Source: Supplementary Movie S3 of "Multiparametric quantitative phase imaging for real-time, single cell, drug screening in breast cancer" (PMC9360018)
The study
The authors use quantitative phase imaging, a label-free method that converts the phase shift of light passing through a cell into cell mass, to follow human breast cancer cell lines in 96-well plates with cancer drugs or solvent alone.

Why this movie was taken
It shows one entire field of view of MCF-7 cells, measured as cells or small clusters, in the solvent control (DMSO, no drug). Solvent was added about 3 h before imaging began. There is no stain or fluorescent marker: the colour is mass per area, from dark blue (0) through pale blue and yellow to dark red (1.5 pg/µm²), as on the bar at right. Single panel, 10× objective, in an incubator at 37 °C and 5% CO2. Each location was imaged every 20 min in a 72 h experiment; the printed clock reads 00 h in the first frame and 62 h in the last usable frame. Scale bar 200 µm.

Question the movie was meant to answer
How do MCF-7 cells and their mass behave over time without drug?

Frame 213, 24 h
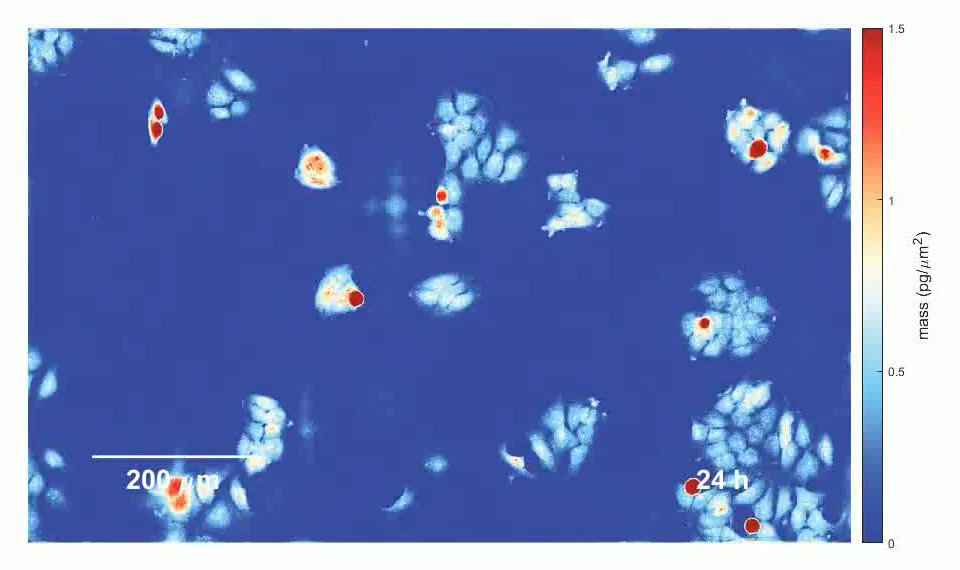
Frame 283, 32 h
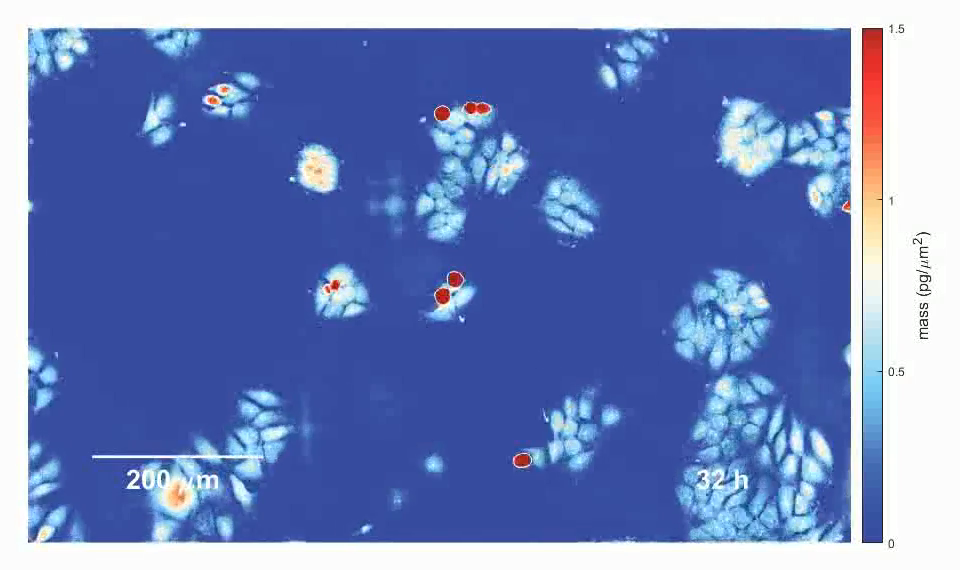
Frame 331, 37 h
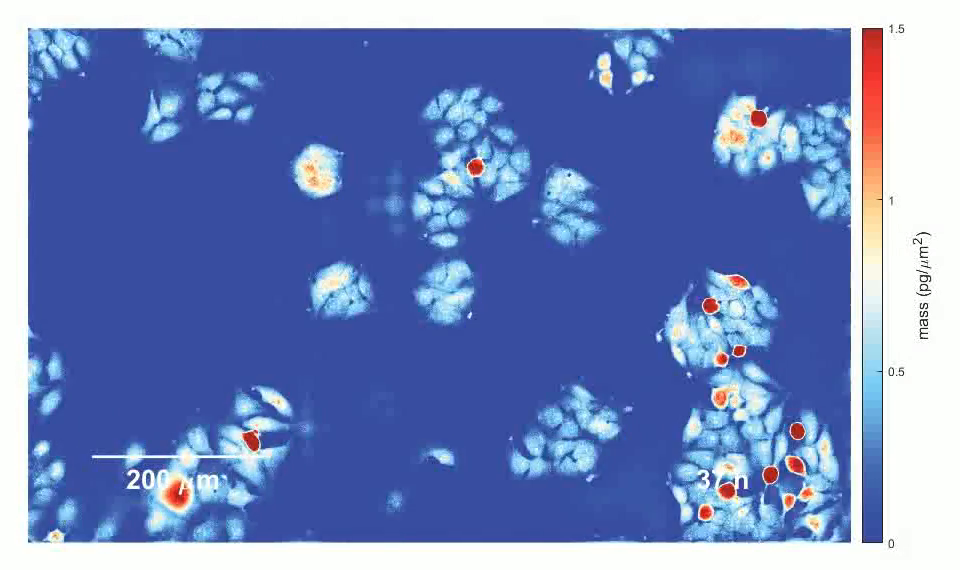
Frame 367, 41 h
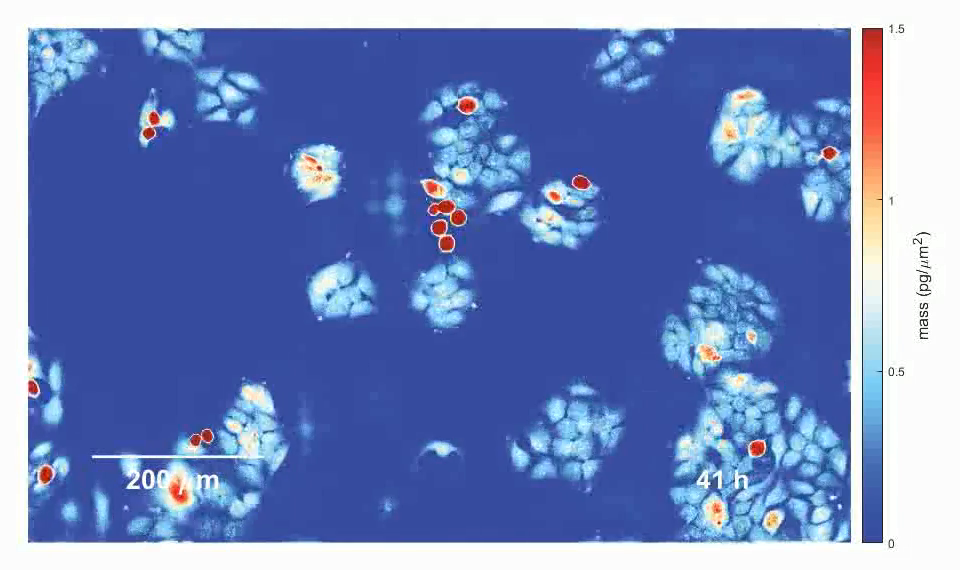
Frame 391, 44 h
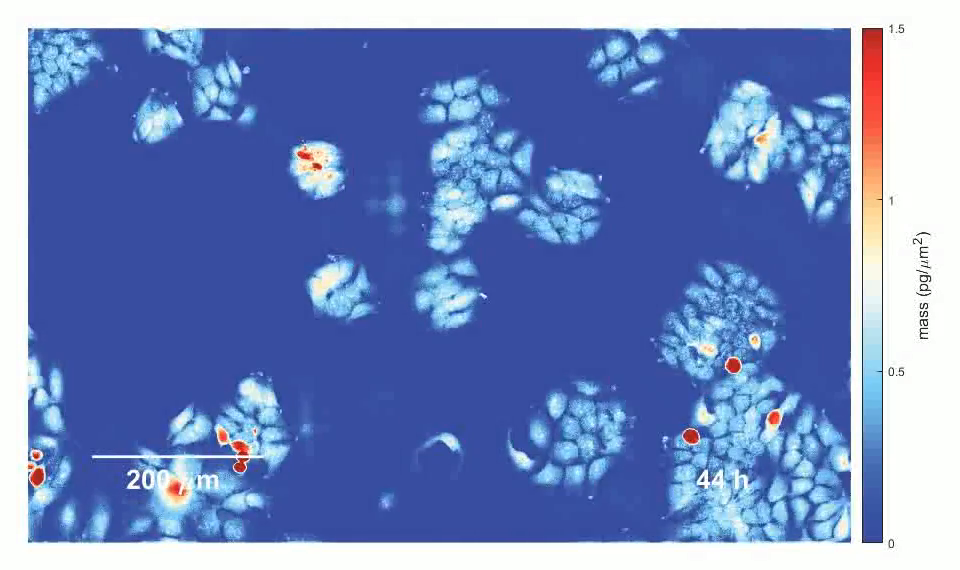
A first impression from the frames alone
A local block of cells stays nearly in step through three rounds of division. Seen: dense bodies appear here at about 23 to 25 h, then the lobe goes to about six bodies at 41 h, and a band of about eight bodies forms at the waist at 60 h and flattens almost completely by 61 h. The spacing is about 17 to 19 h each time, while the rest of the island is mostly flat at those moments. Known: related cells have correlated cycle times, but variation normally spreads descendants out over generations. Inference: synchrony this tight by the third round could be unusually precise inheritance, or active local coupling (junctional, paracrine or mechanical) that triggers neighbours to enter mitosis. The cells were not lineage-traced, so the blocks may not be exactly the same family.

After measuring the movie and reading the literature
One small cell family divides nearly in step
In one untreated breast cancer culture, the descendants of two neighbouring founder cells divided within about two to five hours of each other in each of four rounds, most simply because relatives inherit similar timing, although signalling between the touching cells was not tested.

The observation is real in one lobe, and tracing adds a first round that the reader missed. The file holds the 20 min series. Two isolated neighbouring cells divide at 6.3 and 7.0 h; 4 of 4 daughters divide at 22.7-25.0 h, 8 of 8 granddaughters at 40.3-42.7 h, and about 15 of roughly 16 cells at 56.0-60.7 h. Round means are 17.2-17.6 h apart. Rounds 1-3 are traced. In round 4 the lobe was followed as a block, and two to four divisions on its upper edge may belong to other cells. The band at 60 h is only the later part of that round.

What this shows is synchrony among kin of two in-phase founders. What causes it is not tested: contact was not perturbed, and touching and separated cousins could not be compared.

Inherited timing is the simplest reading. A simulation without coupling, using published sister and cousin correlations, gives a round 3 this tight in 26-4% of families for cycle variation of 6-10%. Since this lobe was chosen as the most striking of about eight islands, that is not surprising at the lower end; at 12% or more the fit is poor. Two of three counted families, equally compact, spread to 6-7 h and at least 12 h by round 3, so contact alone does not hold cells in step. Across the field, nearby mitoses are in excess at zero delay and again about 18 h later, with no same-time excess beyond 60 px.

I first claimed that touching non-kin keep their own time throughout. A direct count narrows this: neighbours within 30 px divided inside the lobe's window in 0 of 1, 0 of 5 and 3 of 8 events, where chance predicts about 0.2, 0.9 and 3.2. That shows no recruitment of neighbours but cannot exclude it. An upper-island cell slightly further away also divided at 42 h.

One result leans the other way: the later branch caught up, so spread did not grow from round two to three. Size control predicts such compensation (PMC7018508), but weak coupling would too.

None of the paper's five main figures plots division timing; Fig. 2c averages 476 control clusters. Figs S3 and S4 and the text passages searched do not mention it either. Movie S6 is a crop of this field, so there is no independent repeat. Clonal synchrony beyond an uncorrelated model is already published for marrow stromal colonies (PMC13473582). This is one MCF-7 example of a known kind, most likely inherited.

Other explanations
1. Active local coupling (junctional, paracrine, mechanical): about 15%. For: catch-up between branches; in round 3, six of eight cells rounded or divided within about 40 min in a touching chain; short-range same-time excess. Against: 2 of 3 touching families desynchronise; neighbours show no excess (3 of 14 events in window, about 4.3 expected), with low power. Coupling limited to kin is not tested.
2. Common external cue: about 4%. Pairs beyond 60 px show no same-time excess, but far pairs do show a slight rise at a 4-8 point delay (1.2x), within the control's own noise.
3. Chance with selection, no inheritance: about 5%. Joint p about 3e-4 at CV 10%; at CV 4.6% with no sister correlation it is 18%, so a very narrow cycle distribution alone could suffice.
4. Artefact: under 1%. Bodies split into two daughters and cell number rises.

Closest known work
NEAREST: PMC13473582 (opened). Human bone marrow stromal colonies show step-like growth from synchronised mitoses at 2, 4, 8, 16 cells, tighter than an uncorrelated branching model, fading with generations, attributed to correlated division times; contact thought unlikely because sisters lie about 0.43 mm apart. Same: clonal synchrony over several rounds. Different: here MCF-7 kin stay touching. Left as new: only one MCF-7 example.

PMC7018508 (opened): neuroblastoma and mouse ES cell trees; cycle lengths correlate up to second cousins, explained by inherited size and cycle speed.

PMC6299096 (opened): colon cancer line; sister correlation 0.73, cousin 0.34, mother-daughter about 0; similar sister fates not due to proximity.

PMC13624361 (opened): untreated MDA-MB-468; suggests synchronisation through ancestry or communication, hypothesis only.

PMC9822260 (abstract only): hidden inherited factors set division-time correlations.

Eight searches found no MCF-7 report of four-round family synchrony.

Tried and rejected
- Coarse sampling or splices: rejected.
- Mixed families: rejected for rounds 1-3; unresolved for the upper edge in round 4.
- Whole-field cue: no same-time excess beyond 60 px.
- My first claim that touching non-kin are out of phase in every round: withdrawn. The count in a check finds 3 of 8 nearby events inside the round 4 window, as chance predicts; it supports only "no excess".
- Replication in S6: same field.
- Automatic event linking as main count: merges crowded bodies. It also limits the neighbour count in a check.
- Shuffled-position control not flat (0.7 to 1.3), so field ratios in that range were not used.

